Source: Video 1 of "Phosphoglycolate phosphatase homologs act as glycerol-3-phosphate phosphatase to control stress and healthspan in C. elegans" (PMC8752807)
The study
The authors change the levels of PGPH enzymes in C. elegans, by deletion, RNAi or overexpression, and test effects on metabolism, stress responses and ageing. Locomotion is one of their measures of health with age.

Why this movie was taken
It is the control for a set of locomotion movies that also includes worms overexpressing pgph-2 and plates with 2% glucose. It shows a control animal at day 9 on a standard NGM agar plate without added glucose. The exact control strain is not detailed; the text refers to control/wild-type animals. There is one greyscale panel, with no fluorescent marker or colour code. Worms were filmed with a Wormtracker system; the methods give 30 s per recording, but no clock or scale bar is printed, and the playback speed is not stated. About half of the 826 frames are distinct, so many are repeats. Software computed speed, peristaltic speed and body bends per second.

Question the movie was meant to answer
How does a control worm of this age move on a standard plate, in body bending and in travel?

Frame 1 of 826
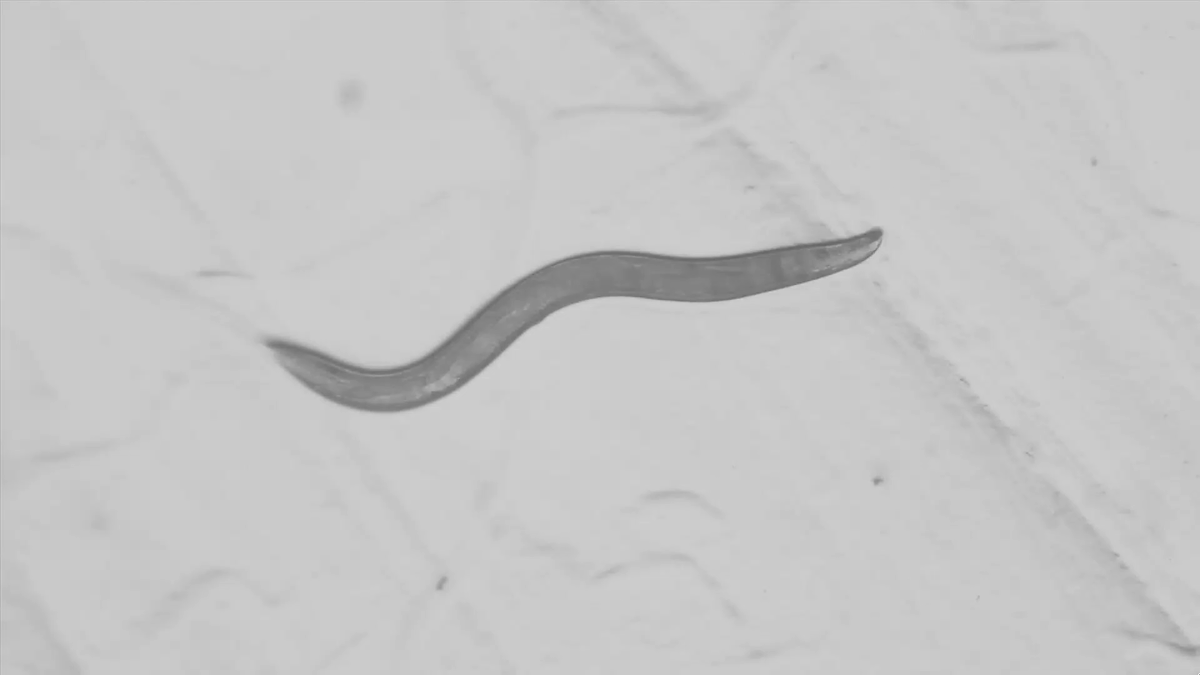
A C. elegans crawls by passing bends along a body held stiff by internal pressure and cuticle. Four strips of body wall muscle, two dorsal and two ventral, shorten in alternation: cholinergic motor neurons excite one side while GABAergic neurons relax the other. Stretch feedback helps pass each bend to the next segment, and grip on the agar turns a backward-travelling wave into forward travel. In ageing worms, known losses in neuromuscular transmission, and later in muscle structure, slow this cycle. This control gives the day 9 baseline, without added glucose or pgph-2 overexpression, for how often the body bends and how far that carries it.

The worm now holds a shallow S: one end half is strongly curved, the mid-body bends the opposite way, and the other end is nearly straight with a slightly upturned tip. Opposite muscle sides are therefore probably shortened at different points along the body, as in a crawling wave, though one frame cannot show whether it is moving. The blunter end, paler in front of the dense gut, is probably the head with its pharynx; the sharper end would be the tail. The trunk remains full and smooth in outline, without obvious wasting. Faint curved grooves in the agar are probably older crawling tracks, not necessarily this worm's.

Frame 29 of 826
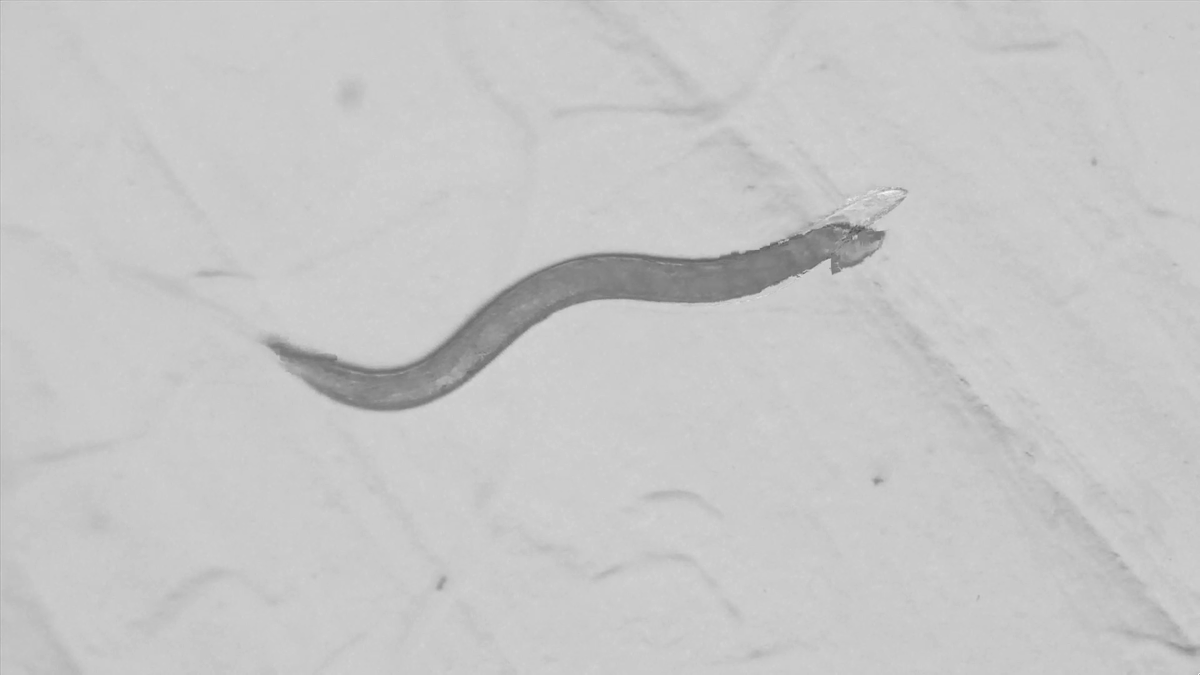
The worm is unbending its head, but here its current head shows only as a pale outline; the dark, torn body is the opening picture, which the video coding has not refreshed. When the outline first appears, the head already points sharply to one side. It then swings back and reaches forward, until it lies nearly in line with a gently curved neck. The muscles on the inside of the curl are therefore probably relaxing while those opposite shorten. The doubled tip is two moments overlaid, not injury or shed cuticle.

Head and neck muscles have finer motor control than the trunk. In other work SMD motor neurons drive head-casts at about 1 Hz, bends that end before the mid-body (PMC7014571), so the head can explore without the whole body bending. This unbending could belong to such a cast or to the start of a crawling wave. The fixed S of the dark trunk cannot decide between them, because that image is old: it shows neither a held posture nor a lack of travel. At day 9, anterior nerve and muscle still appear to respond, although the outline gives direction better than size.

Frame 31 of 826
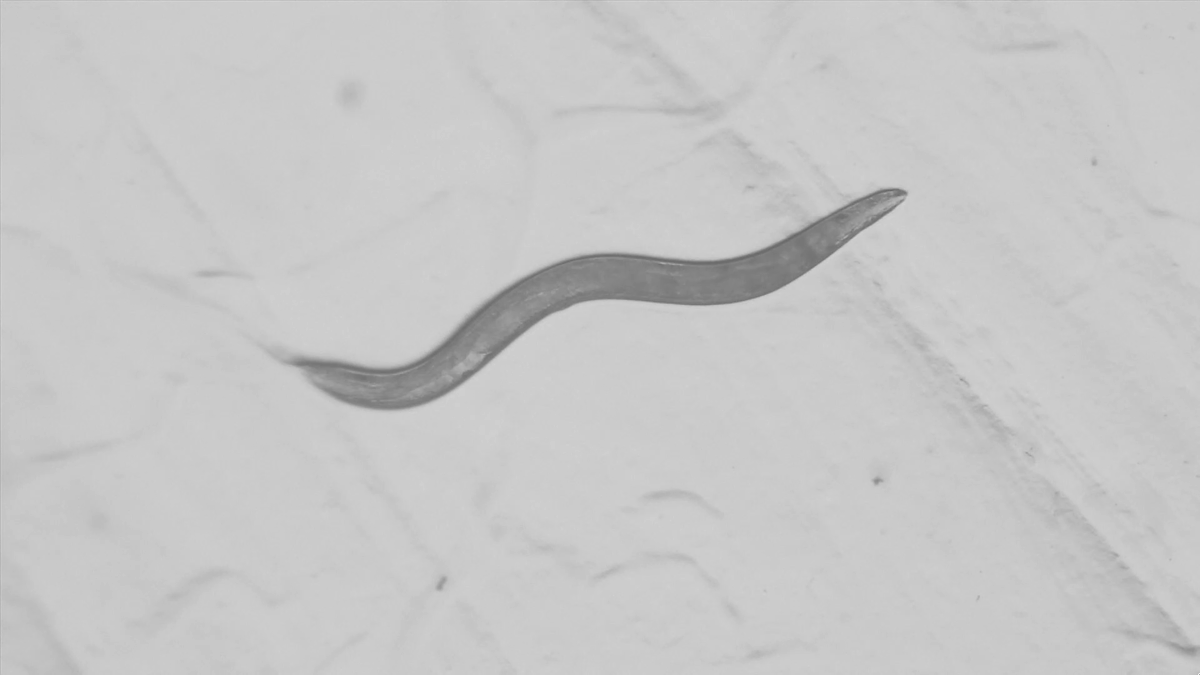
The worm's true posture now replaces the stale picture, and its body lies about 4% of body length further forward. Tail, trunk and a bright patch in the rear gut have all advanced by similar amounts, so this is real crawling. It happened over an unknown time, because the body shown until frame 29 was an older image; no speed can be taken from this step.

The S itself is nearly the same, and its mid-body and rear bends have moved only about 2% on the agar. The body has therefore mostly slid forward through its bends, as a crawling worm with good grip does.

The head is intact, tapered and aligned with a gently curved neck, exactly where the pale outline lay. This confirms that the outline was the current head, and that the unbending it showed was real.

Opposite bends in the neck, mid-body and rear are probably held by sustained muscle activity and agar grip. The paler anterior, probably the pharyngeal region, still supports calling this end the head.

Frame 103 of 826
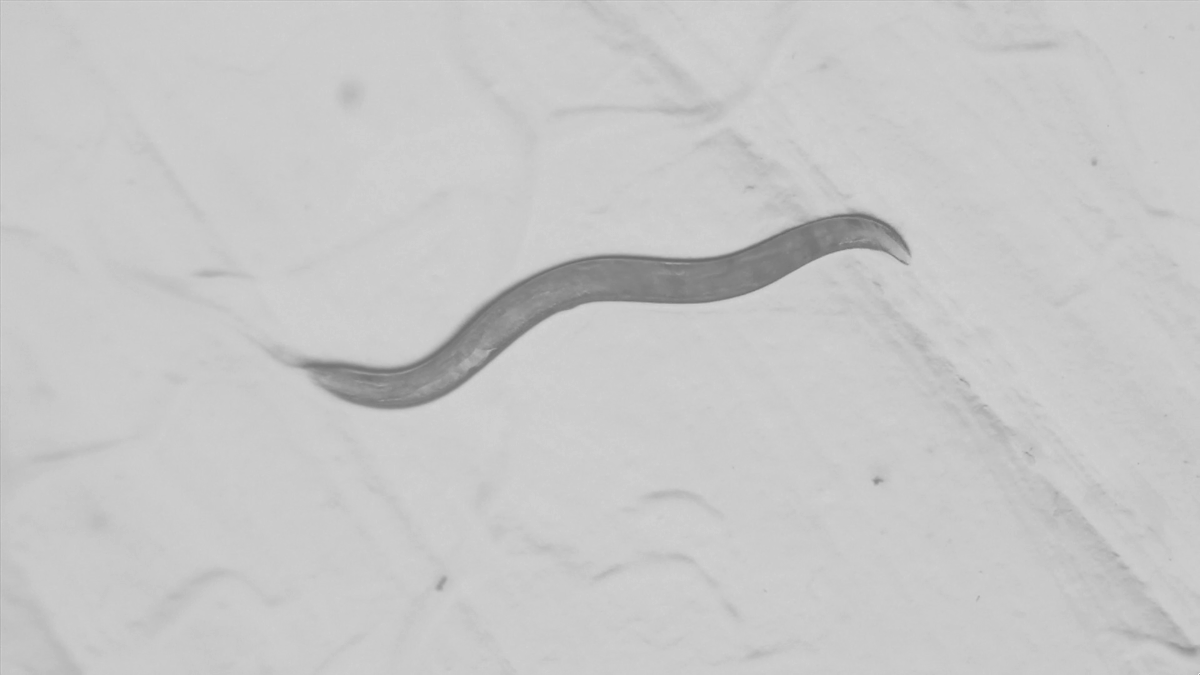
The worm is swinging its head from side to side while the trunk stays anchored, which now clearly shows that its anterior nerves and muscles still drive alternating bends at day 9. The head first curls further toward one side, straightens, then bends to the opposite side. This second bend starts near the nose and deepens until it includes the front of the neck. The head muscles probably shorten on one side and then the other, under the SMD- and RMD-type control mentioned earlier.

The mid-body and rear bends stay in almost the same places on the agar, and the tail shifts forward only slightly. The bend has therefore entered the neck without yet becoming a propulsive wave. It may be exploration, or the first stage of a forward wave that trunk motor neurons have not yet passed on. If the movie spans 30 s, this took about 2.6 s, so the lack of travel looks more like a pause than slow crawling, although aged coupling could also contribute.

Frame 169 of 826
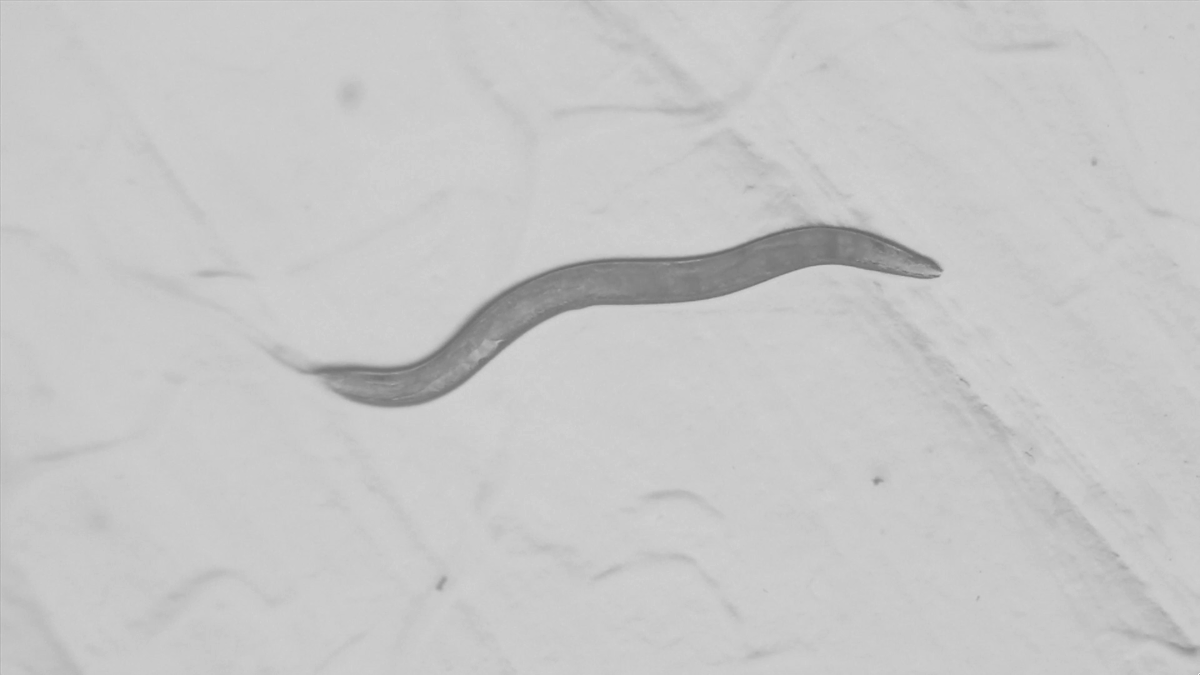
The worm is now edging forward, and its neck bend is passing backward along the body, so the head swings have begun to join a slow forward wave. The nose swings out of its bend until the head is nearly straight, curls back to the same side, then reaches forward. By the end the crest of the bend lies near the pale-to-dark boundary, probably where the pharynx meets the gut; before, it lay nearer the nose. That boundary and the tail both advance by roughly 2% of body length, while the trunk bends stay almost fixed on the agar.

Fixed bends do not rule out a wave, as my earlier notes implied: in crawling without slip, the body slides through bends that stay still on the agar.

Motor neurons are therefore probably passing the bend on, but slowly. If the movie spans 30 s, this took about 2.4 s. Low forward drive or aged neuromuscular output could explain the slowness, and these frames cannot separate them.

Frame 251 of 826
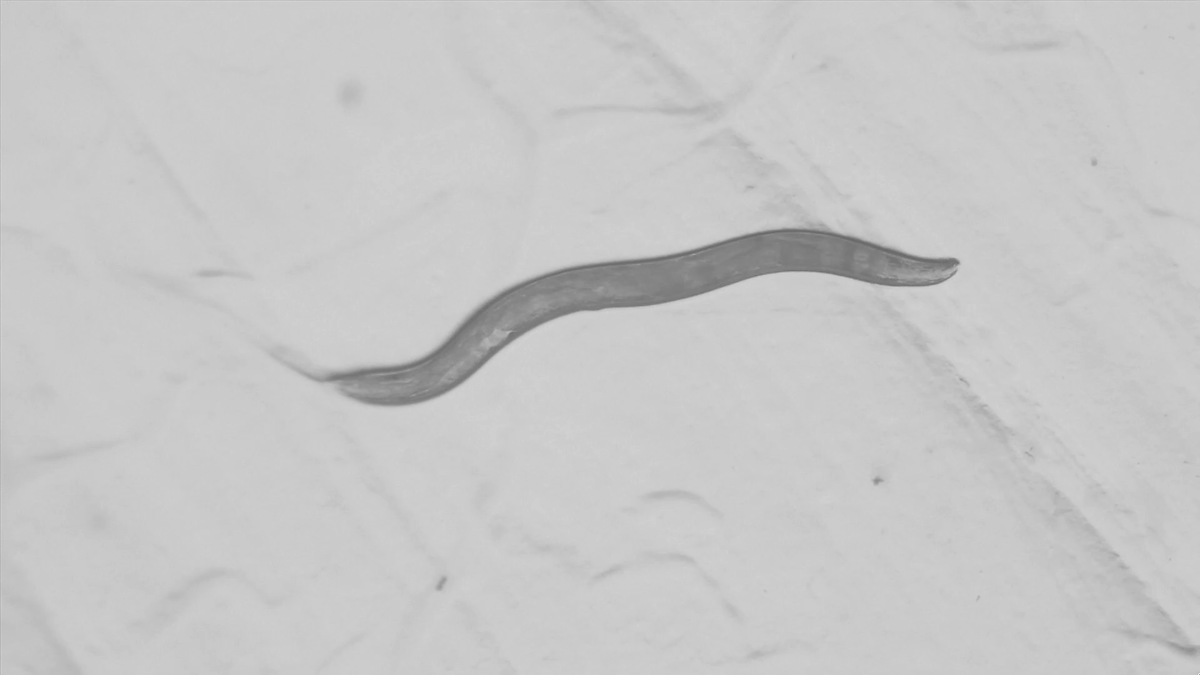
The worm is starting the next half of its crawling cycle: a bend to the opposite side now forms in its head while the earlier one moves back into the trunk. The nose first dips further into the old bend, then crosses over, briefly straightens and curls more firmly the other way. The muscles on the two sides of the head have therefore probably swapped roles, shortening and relaxing in turn.

Meanwhile the crest of the older bend passes from the pharynx-gut boundary to just behind it, which strengthens the case for a forward wave over head exploration alone. The boundary advances by about 3% of body length and the tail by slightly less. The crest also shifts backward on the agar, so grip is imperfect or the bend is changing shape, while the rear bends stay nearly fixed.

If the movie spans 30 s, this took about 3 s. The head swings repeatedly while travel stays slow, so head movement is a poor measure of propulsion here; low forward drive and aged trunk output both remain possible.

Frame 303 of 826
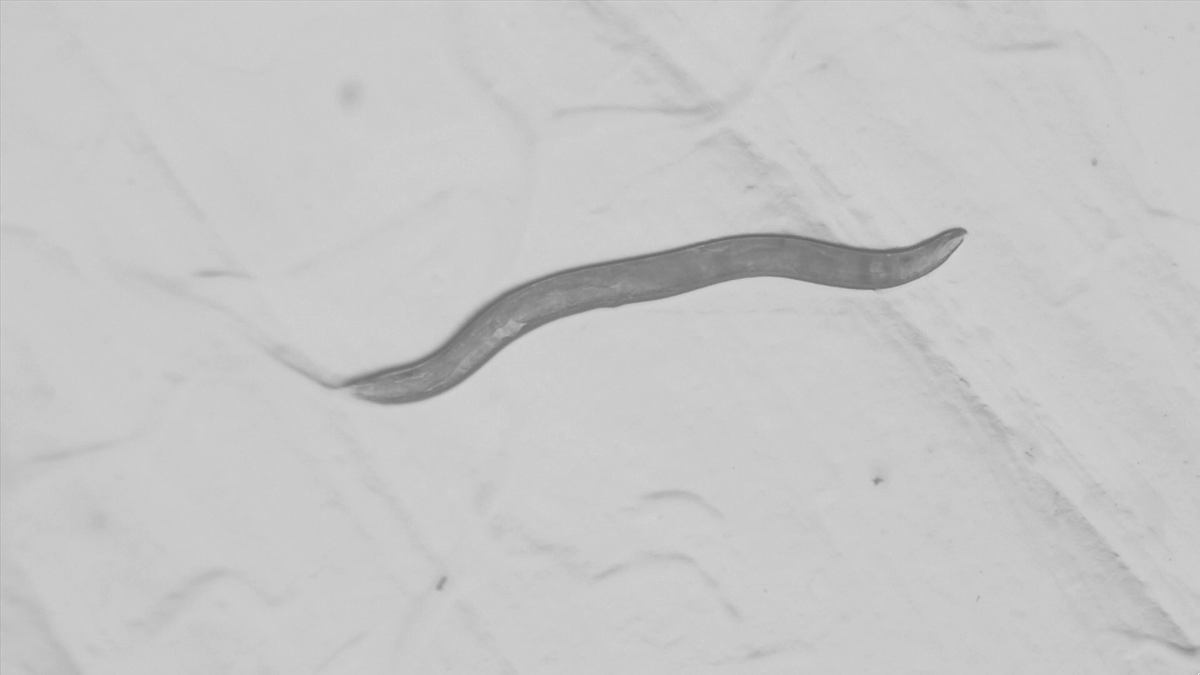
The worm has carried its next half-cycle through the neck: the bend that was forming in the head now has its crest at the probable pharynx-gut boundary whenever the nose reaches out. The older, opposite bend moves further back into the trunk. The nose first curls into the new bend, reaches out nearly straight, curls in more tightly, then reaches out again. Head muscles thus add quick, small movements on top of the slower wave, which trunk motor neurons are probably relaying.

The older bend stood near this boundary at frame 169. If the movie spans 30 s, a half-cycle therefore takes roughly 5 s, slow beside the roughly 0.5 Hz crawling undulations reported in other work (PMC7014571).

Tail and trunk advance by about 2.5% of body length in 1.9 s, quicker than in the earlier intervals. The older crest still slips backward on the agar by about 4%, while the rear bends stay nearly fixed. The anterior wave thus propels the worm, but much of it only reshapes the shallow front half, perhaps through weak trunk bending or poor grip.

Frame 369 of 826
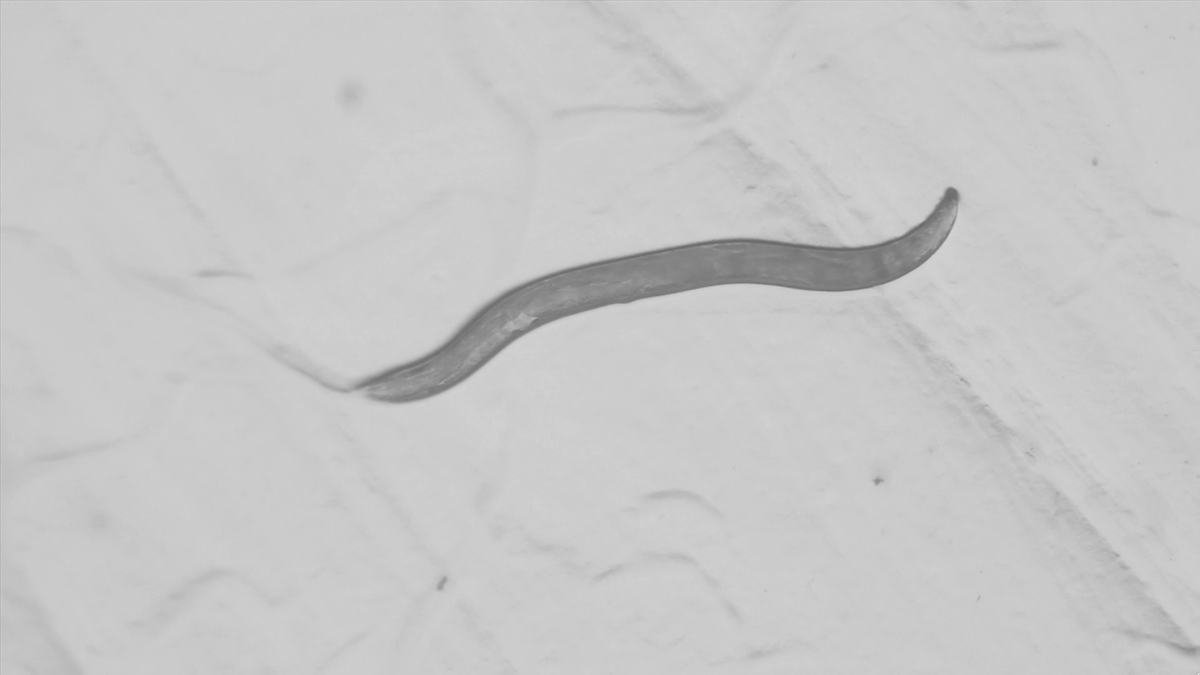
The worm is deepening its neck bend and passing it back along the trunk, but its head has not yet begun the opposite bend. The nose reaches out almost straight, curls in tightly, reaches out again, then curls in once more, always toward the same side. A small mid-body bump, probably the vulva, lies on the other edge, which would make this side dorsal. Dorsal head muscles would then stay mostly shortened, with brief relaxations.

The dorsal neck bend now extends past the pharynx-gut boundary, to about 30% of body length from the nose. It and the older ventral bend both slip back on the agar by roughly 4–5%, while the body advances only about 2%, so the wave still outpaces travel. The ventral bend flattens. Behind it, an older dorsal bend that had drifted back to the mid-body finally disappears, so two ventral bends now follow one another there. That dorsal bend has died out halfway along instead of reaching the tail, so the trunk is probably not relaying every bend.

If the movie spans 30 s, each nose cycle lasts about 1.2 s. After frame 169 the head had reversed by frame 251; this bend is not clearly following that timing, so my 5 s half-cycle is only one estimate, not a steady rhythm.

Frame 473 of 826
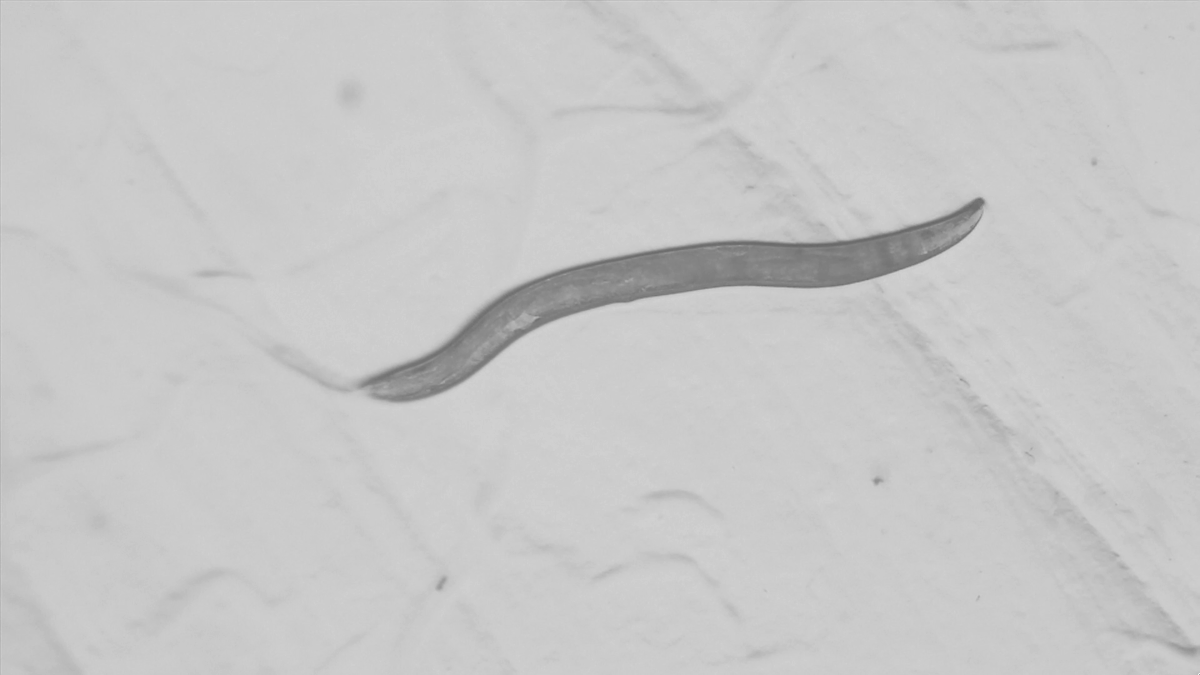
The worm's forward travel stops: its nose keeps flicking, but the neck bend relaxes and the trunk holds still. The nose alternates between curling to the probable dorsal side and reaching out. On two early reaches its tip turns slightly the other way, but this ventral bend never spreads into the neck. Head muscles therefore still switch sides, without starting the next half-cycle.

The rear edge of the neck bend moves back by about 4–5% of body length as the bend flattens, while the older ventral crest stays nearly in place. Tail and vulva-like bump gain about 0.5% or less, nearly all at the very start, then stay put. The nose gains more mainly because the neck straightens, so it would overstate travel.

If the movie spans 30 s, this took about 3.8 s, with nose cycles of about 1.1–1.5 s. These resemble the roughly 1 Hz head-casts seen in other worms, which normally end before the mid-body (PMC7014571), so their failure to propel the trunk is not in itself a defect. Weaker forward command could explain the stop, as could aged muscle output or coupling.

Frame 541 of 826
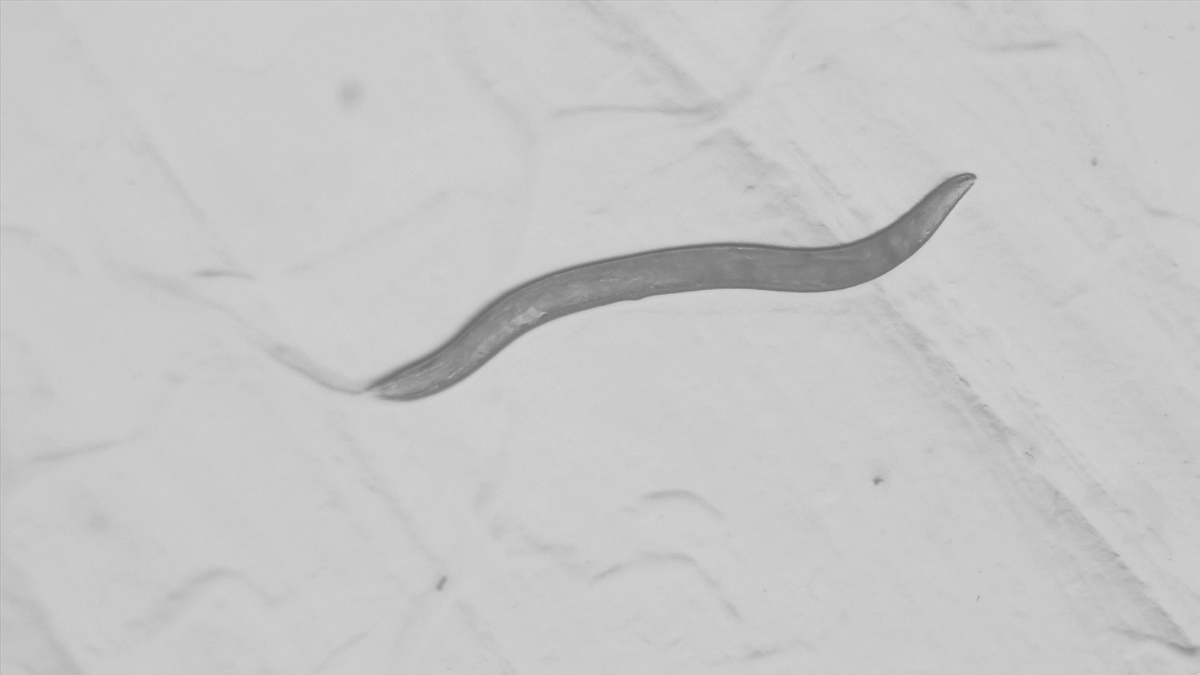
The worm has rebuilt its fading neck bend on the same side, and its trunk starts to travel again as it does so. At first the nose reaches out until the head is almost straight, and the body stays still. The head then curls tightly to the probable dorsal side, its strongest curl for several seconds, and finally reaches out again, leaving the greatest curve near the probable pharynx-gut boundary. Dorsal head muscles therefore probably shorten first and those of the neck follow, while the front of the head relaxes. The slight opposite turn of the tip could begin the next half-cycle, but it has not entered the neck.

Tail and vulva-like bump advance about 1.4% of body length, all of it during and after the tight curl. If the movie spans 30 s, that is about 1 s out of 2.5 s, or some 1.4% of body length per second. The nose ends slightly further back only because the neck bends.

Head, neck and trunk thus pick up together, which makes the earlier stop look more like a temporary drop in forward drive than fixed muscle failure, although trunk force is not tested.

